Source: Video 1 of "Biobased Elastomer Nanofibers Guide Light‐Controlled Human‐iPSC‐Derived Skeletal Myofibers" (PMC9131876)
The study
The authors make skeletal myofibers from human induced pluripotent stem cells (PAMV1 line) carrying a doxycycline-inducible PAX7 gene and the light-gated ion channel Channelrhodopsin-2 fused to YFP. They culture them on suspended, aligned nanofibre sheets or on ordinary tissue culture plastic, and compare how the cultures behave when activated by light.

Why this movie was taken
It is part of the contraction tests done between days 8 and 20 of myotube differentiation, in which a culture gets a single 0.5 s pulse of blue (470 nm) light. From the text, this movie shows the control, myofibers on tissue culture plastic; the file itself carries no condition label and the exact day is not given. It is a single greyscale brightfield view, with no fluorescent marker shown. The paper says videos were captured at 20 frames per second; no clock is printed and the moment of the light pulse is not marked. Scale bar 200 µm.

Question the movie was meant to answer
How do myofibers on this surface behave when stimulated with light, and how does their arrangement afterwards compare with that before?

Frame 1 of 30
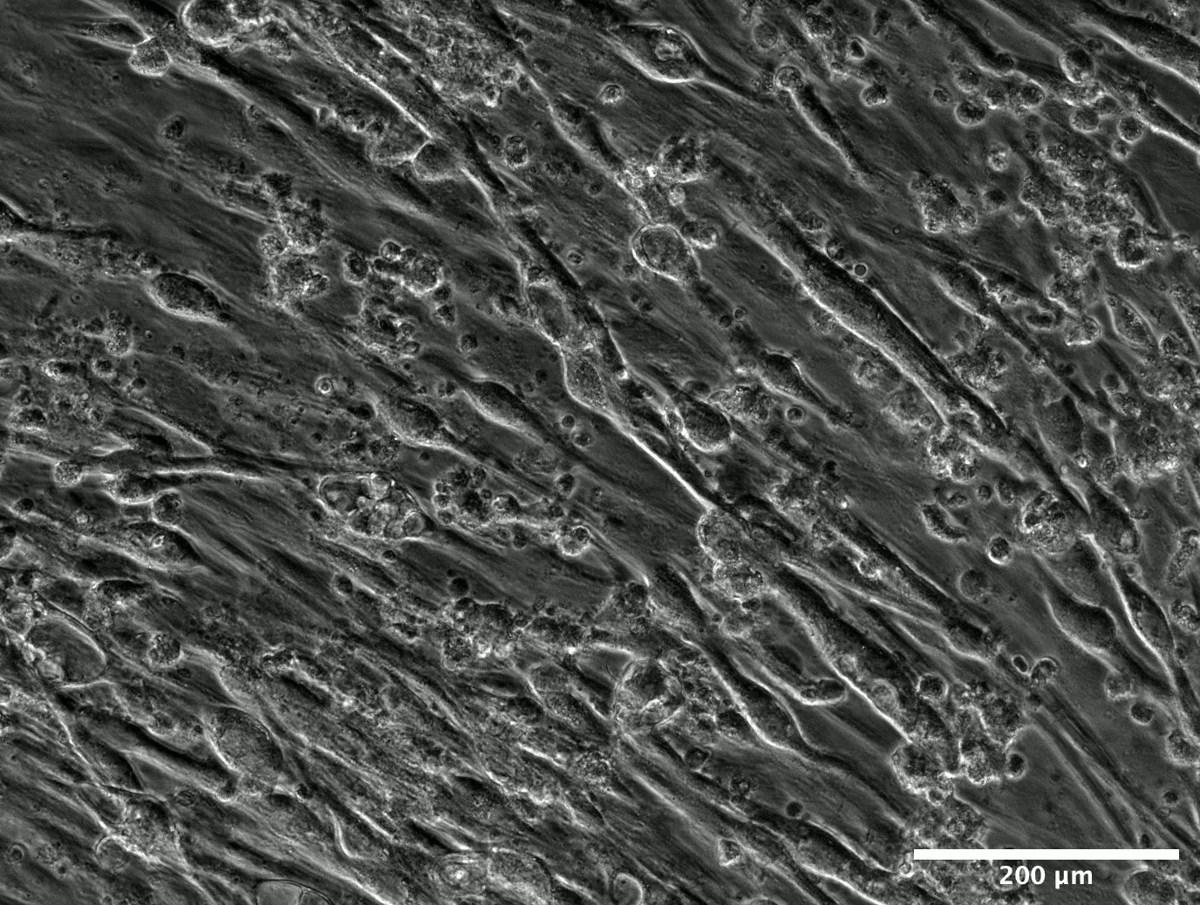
These human iPSC-derived myofibers are muscle cells formed by fusion of PAX7-induced progenitors, and they carry Channelrhodopsin-2, so blue light should stand in for the motor nerve. In muscle cells generally, the opened channel passes cations, the membrane depolarizes and fires, the sarcoplasmic reticulum releases calcium, and myosin pulls on actin until calcium is pumped back. In a living muscle that force passes to tendon and a compliant matrix. Here, on tissue culture plastic, each fibre pulls against a rigid surface that cannot yield, so its adhesions and its neighbours must carry the load. The pulse therefore tests excitability and also anchorage: whether fibres shorten, relax and return to place, or tear loose.

In this frame the fibres are extended and probably at rest, though one frame cannot prove it. Long, thin fibres, some spanning hundreds of micrometres, run roughly parallel over a finely streaked layer, probably flatter cells and matrix. Several are uneven, with swollen stretches and tapered ends, which suggests variable maturity and attachment. Clusters of rounded, granular bodies on and between them are probably dying or poorly attached cells, common in such cultures. Some fibres touch or overlap, so one fibre's pull could drag others.

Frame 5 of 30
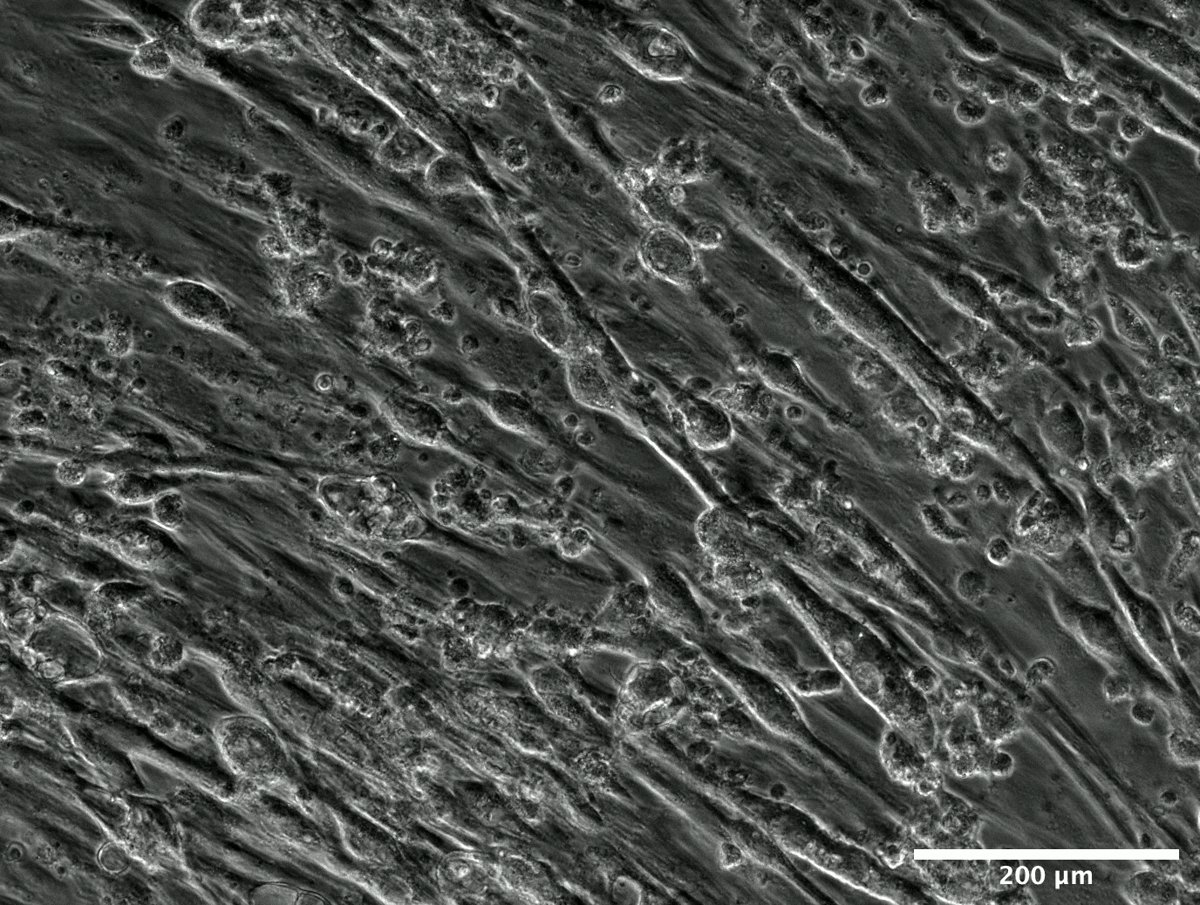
The myofibers have begun to contract, which supports the earlier reading that they started at rest: they are almost still to frame 2, start abruptly by frame 3, then keep shortening more slowly. The thick fibre in the lower right becomes stouter, and its end, with attached rounded cells, draws back roughly 10 µm along the fibre axis. Fibres near the upper left slide the opposite way, carrying attached cells with them, while many isolated round bodies between fibres stay put. So this is tension along individual fibres, not drift of the whole culture.

Across the culture, most of the tissue that moves starts within about two frames. That synchrony fits Channelrhodopsin-2 depolarizing separate fibres at once and calcium release engaging the sarcomeres. The pulse is unmarked, though, so spontaneous contraction remains possible. Thickening is expected when a fibre of constant volume shortens. The rigid plastic cannot give way, so ends that move probably have weak adhesions or are held through softer cells and matrix. Whether they have slipped permanently will show only on relaxation.

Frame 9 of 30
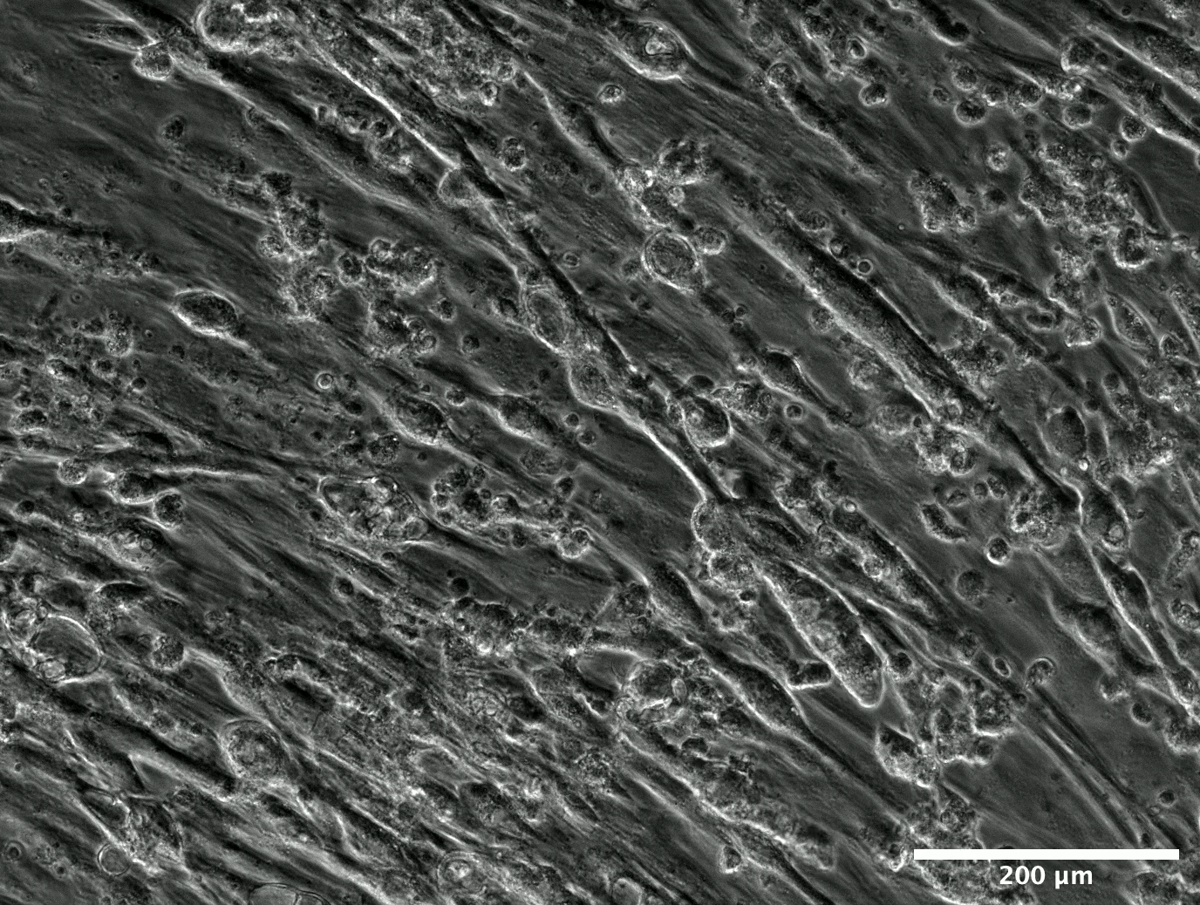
The contraction now overloads anchorages: the thick fibre at lower right pulls free of the cell cluster at its end. It first keeps shortening with the cluster in tow. Its end then narrows into a rounded tip that retracts quickly, opening a gap of about 20-30 µm, while the cluster stops following and settles slightly back. The fibre becomes shorter and blunter, and its round internal bodies shift along with it. That smooth tip suggests the membrane stayed sealed and the adhesion to neighbouring cells or matrix failed, rather than the fibre tearing, though brightfield cannot show the molecular break.

This strengthens the weak-anchorage reading. Since the fibre is still shortening, active sarcomeres plus released elastic tension probably drive the retraction. The fibre near the lower edge has come free as well, slightly earlier: its tapered end withdraws some 30-40 µm between frames 7 and 9. One at right kinks at a cell junction, so load is redistributing unevenly. Reattachment on relaxation looks unlikely but is untested.

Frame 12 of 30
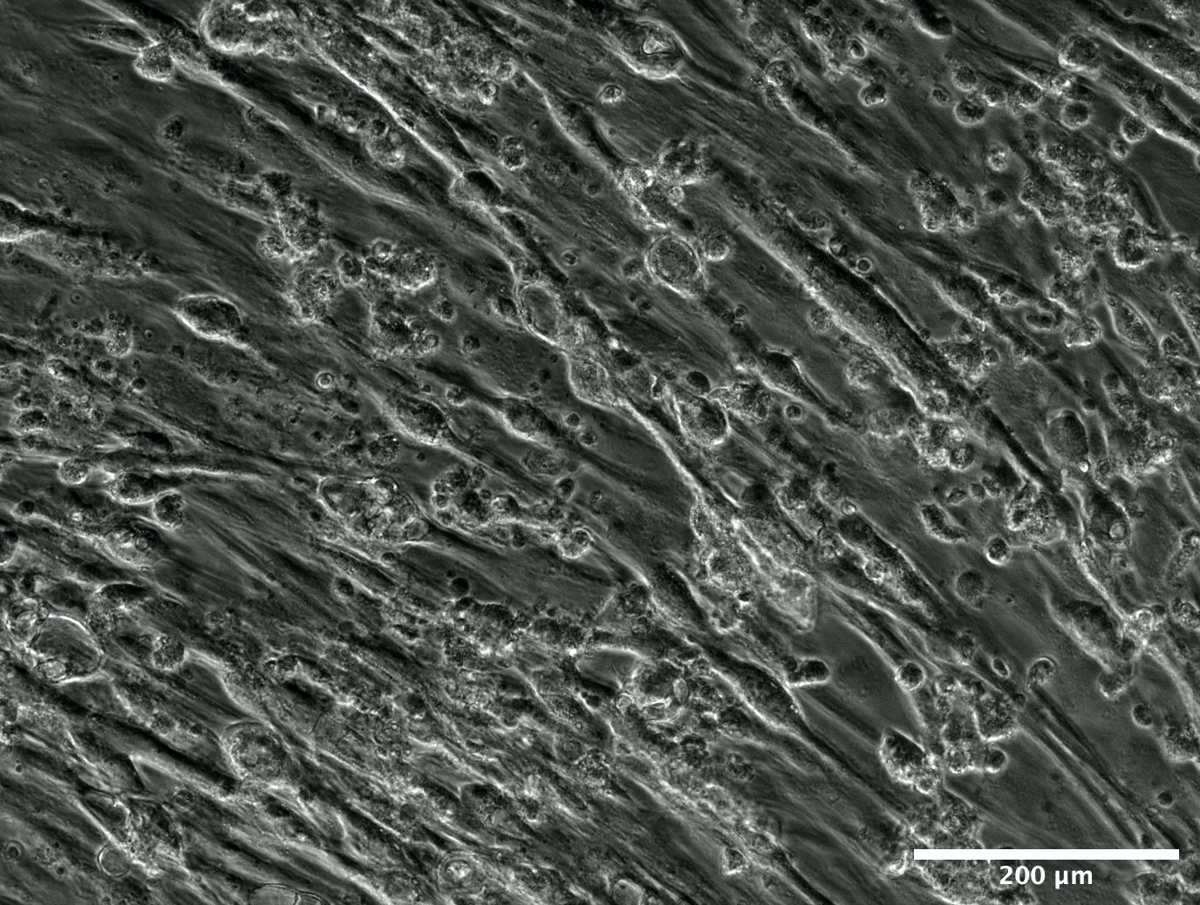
The contraction has turned into recoil, as freed fibres now collapse toward whatever anchorage they have left. The thick fibre's tip withdraws roughly another 70 µm at a nearly steady pace, while the cell cluster it left stays behind and the thin strand beside the widening gap holds. The fibre bunches up, and its sharp, rounded end becomes a crumpled, grainy edge. It has probably begun to lift or fold, though brightfield cannot separate that from membrane damage, so the case for a sealed membrane is now weaker. The beaded strand it joins upstream shifts too, so the lost load is redistributed along the line.

Another failure follows at the right: the slender fibre below the kink abruptly collapses into a narrow strand, with a bright knot beside its neighbour, probably because its far end released. The lower-edge fibre retracts a further 45-55 µm and turns soft and grainy in the same way. Many other fibres barely move, so failure is local, and no relaxation is visible yet.

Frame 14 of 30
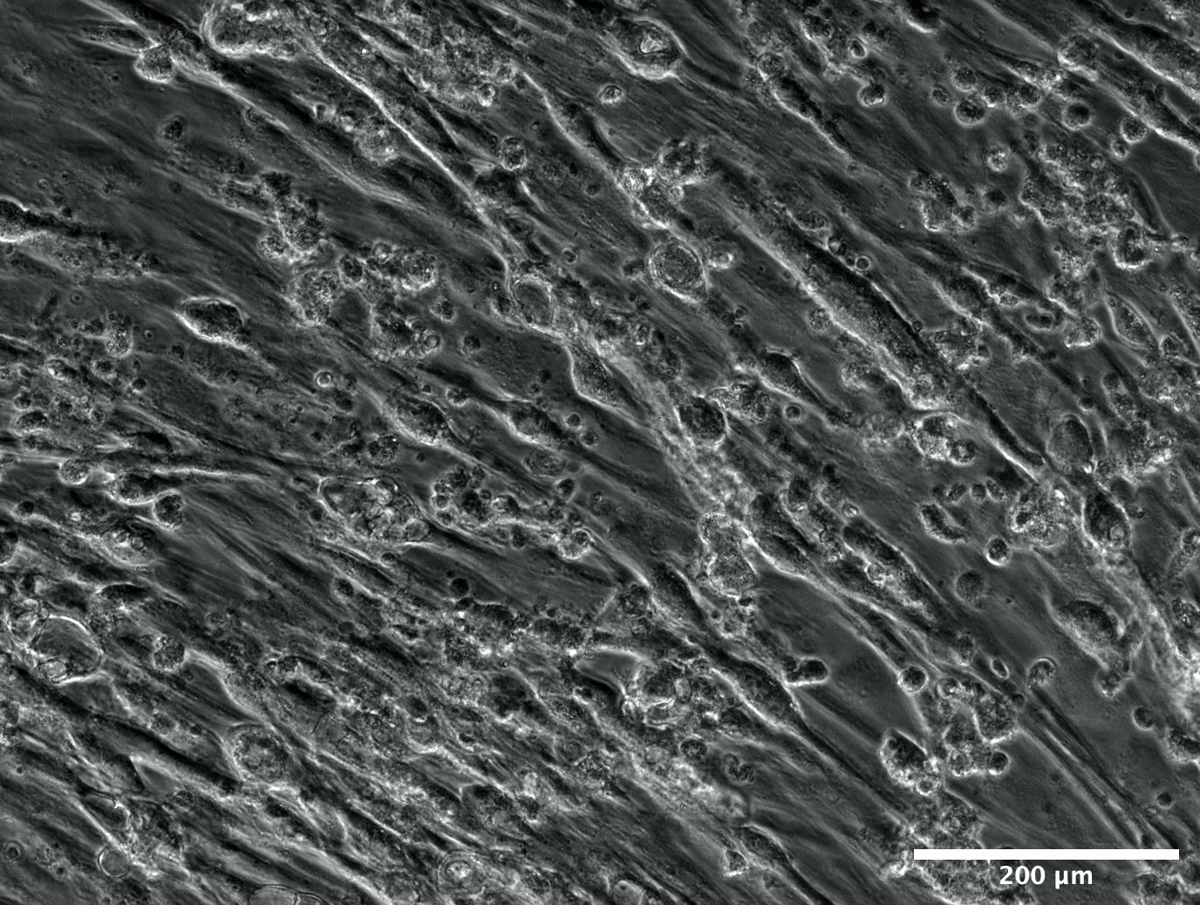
The failing fibres now leave the surface altogether, each recoiling toward whichever end still holds. The thick fibre's tip pulls back close to 100 µm and becomes a soft, blurred band. Tissue across the field takes a double-sized step into frame 14, so a frame is probably missing and the apparent burst of speed need not be biological. Loss of focus favours lifting over simple folding, though membrane damage remains possible. Flatter cells and a round cell along its path now show clearly and have hardly moved, so the fibre apparently slid over them and was poorly bonded to them. Upstream, the beaded strand straightens and its uppermost swelling disappears, as slack and load pass along the line.

At the right, the knot shifts toward the cell junction, and by frame 14 a broad, soft band with a bright tail occupies its path from the field edge. This supports release of the slender fibre's far end, probably outside the field. The long fibre above keeps a blunt tip, drawn back roughly 20-30 µm, while a thin strand still seems to link it to the junction cells. Most other fibres hold, and none visibly relaxes.

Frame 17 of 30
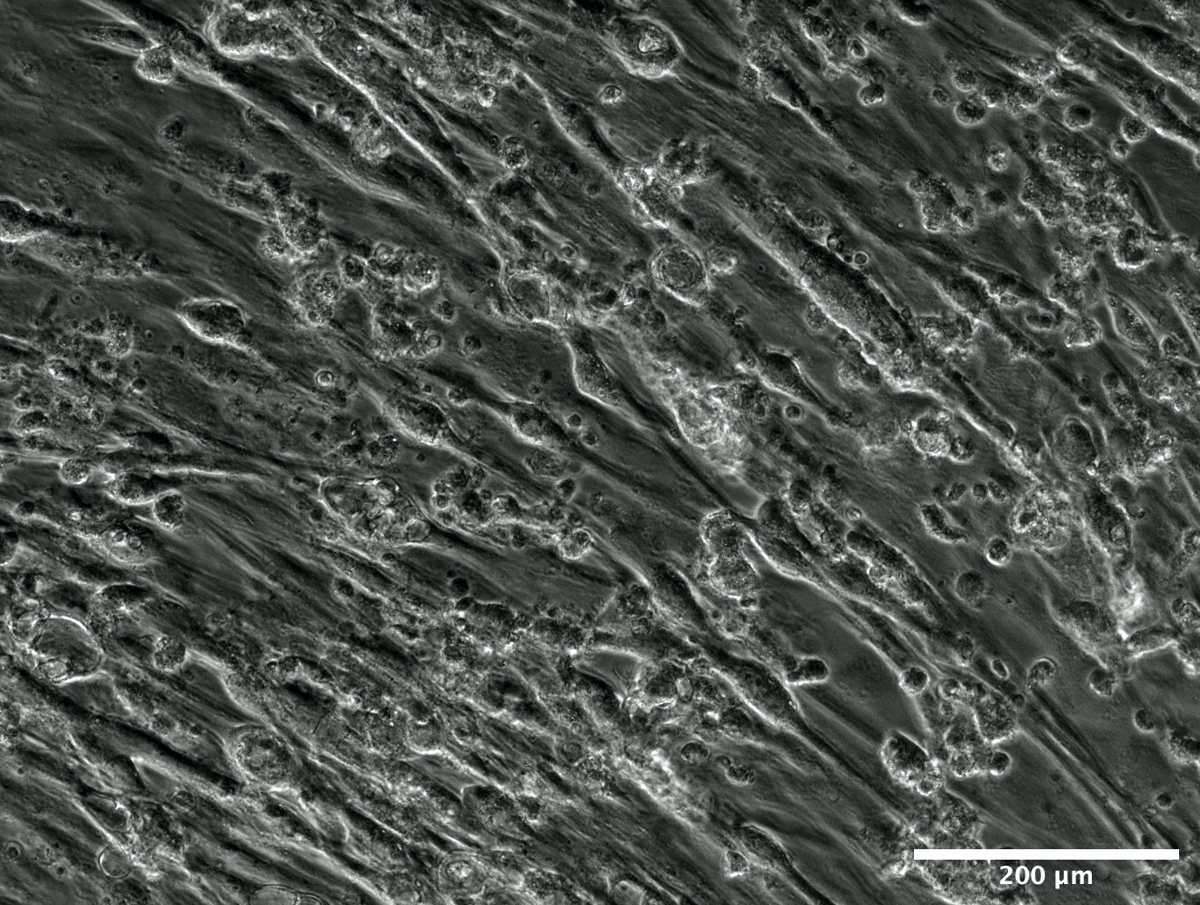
The detached fibres are now compacting around the anchorages they have left. The thick fibre's tip withdraws only about another 30 µm, far less than before, while its soft, out-of-focus band shortens and widens, still tethered by a tapered upstream strand. It now overlies the round cell exposed earlier, which has not moved with it. The slowing probably means stored elastic tension is largely spent and the sarcomeres are near their short limit. Thin strands beneath it stay taut, supporting lifting off an intact layer.

At the right, the slender fibre's bright tail withdraws from the field edge by about 80 µm toward the junction, bunching into a clump below the cell cluster. Its far end is therefore free, while the near end still has some hold near the junction. The long fibre above also narrows toward its lower tip as its thick body shortens.

The lower-edge fibre retracts about 25 µm, uncovering rounded cells. None of these freed fibres re-extends, and very little of the held tissue turns back, so relaxation remains essentially unseen.

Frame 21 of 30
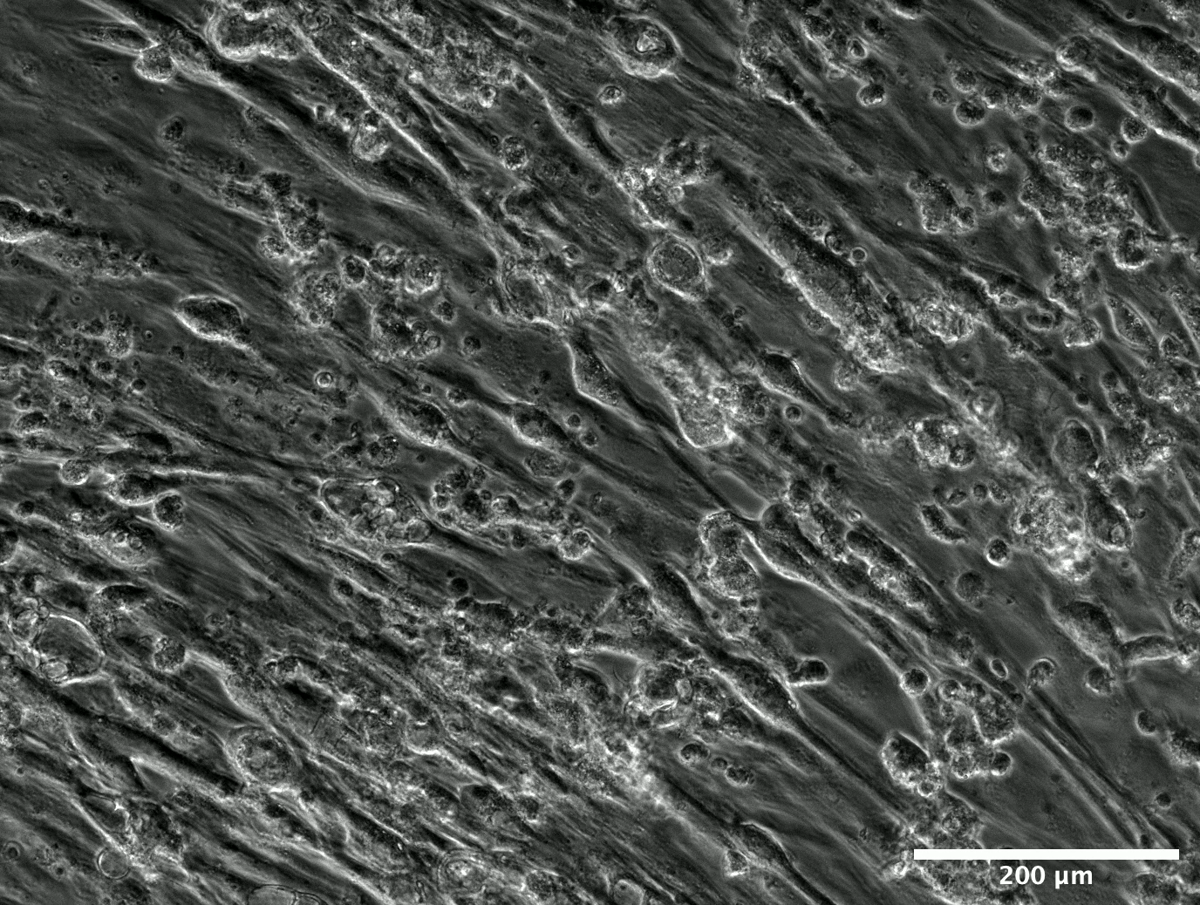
The released fibres keep compacting, while force in the held tissue probably passes its peak. The still-attached fibres stop advancing around frames 18-20, at an average shift of about 10 µm, and a minority begin to slide back. At the right, the freed knot withdraws another 60 µm or so and packs against the cell cluster near the junction. It uncovers an elongated cell that shifts a few micrometres the other way, so the plastic-bound layer survives beneath the departing fibre and springs back.

The long fibre above thickens and its grainy lower end draws back roughly 25-30 µm, while the taut strand beyond it becomes blurred and ragged, probably lifting. A cell clump beside it, earlier dragged along, now rebounds the opposite way as the fibre slides off it.

The thick fibre's soft end withdraws only about 25-30 µm, then stalls around the round cell it overlies; that cell's smooth rim says nothing about the fibre's own membrane. The lower-edge fibre retracts a further 30-40 µm. None of the freed fibres re-extends: even if calcium is falling, unanchored fibres have little to re-stretch them, and sustained contracture would look similar.

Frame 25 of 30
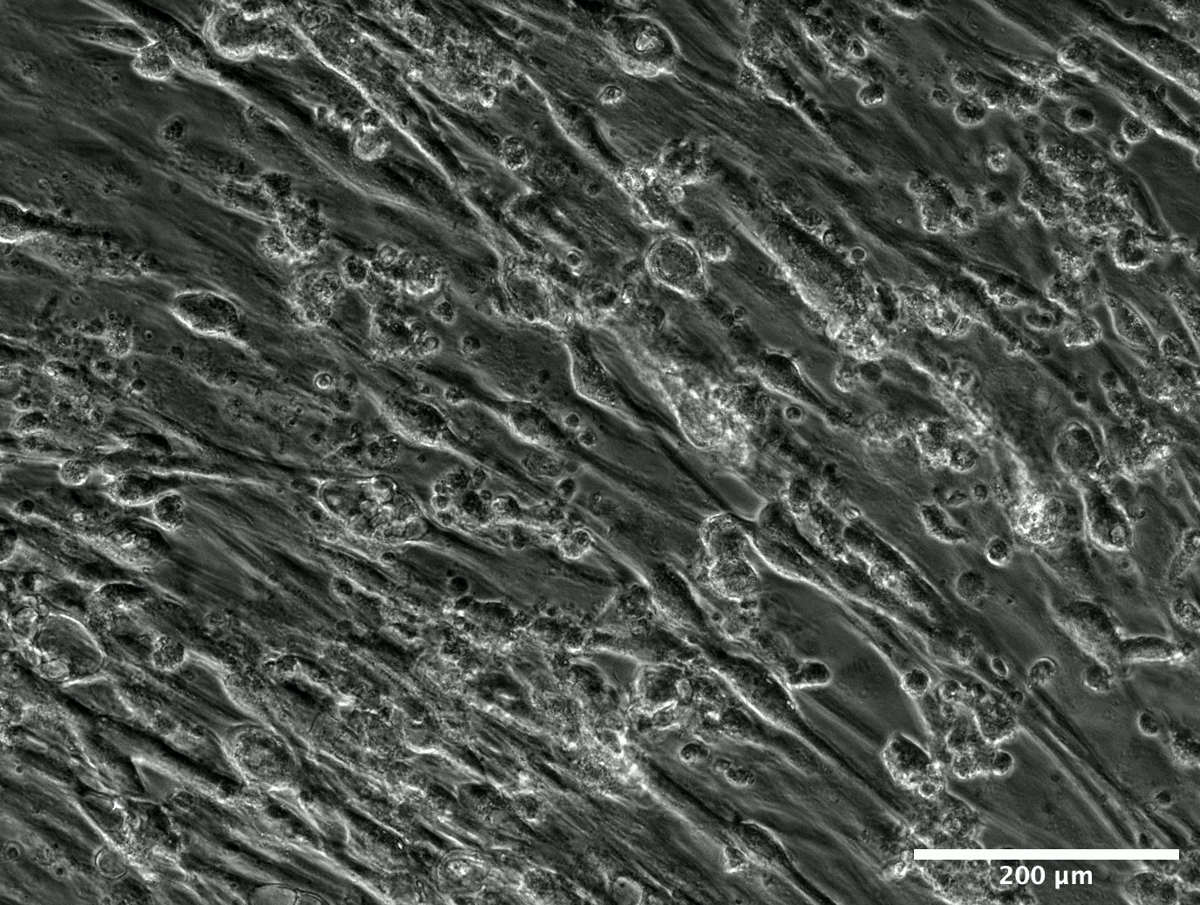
The held tissue now relaxes in part while the released fibres finish compacting. Nearly half of the displaced but still-attached sites slide back toward their starting positions, typically by a micrometre or so, clearest on the left, as expected if calcium and force are falling and stretched neighbours recoil. At the right, freed tissue still withdraws: the knot moves roughly 25-30 µm and rounds up, leaving the elongated cell beside it clear. The blurred strand between knot and long fibre sharpens into a thin tether, so it probably lifted but still transmits tension. The long fibre's grainy end draws back another 15-20 µm, opening a dark gap beside the neighbouring clump, which keeps rebounding the other way.

The lower-edge fibre retracts only about 10 µm. The first thick fibre stops shortening, and from about frame 23 soft, grainy material spreads some 20-30 µm back over the round cell toward its old attachment. Its timing, alongside the return of held tissue, favours slight relaxation, though sagging of a floating end or membrane damage remains possible. It is not recovery of the original length, so lasting disarrangement depends on local anchorage.

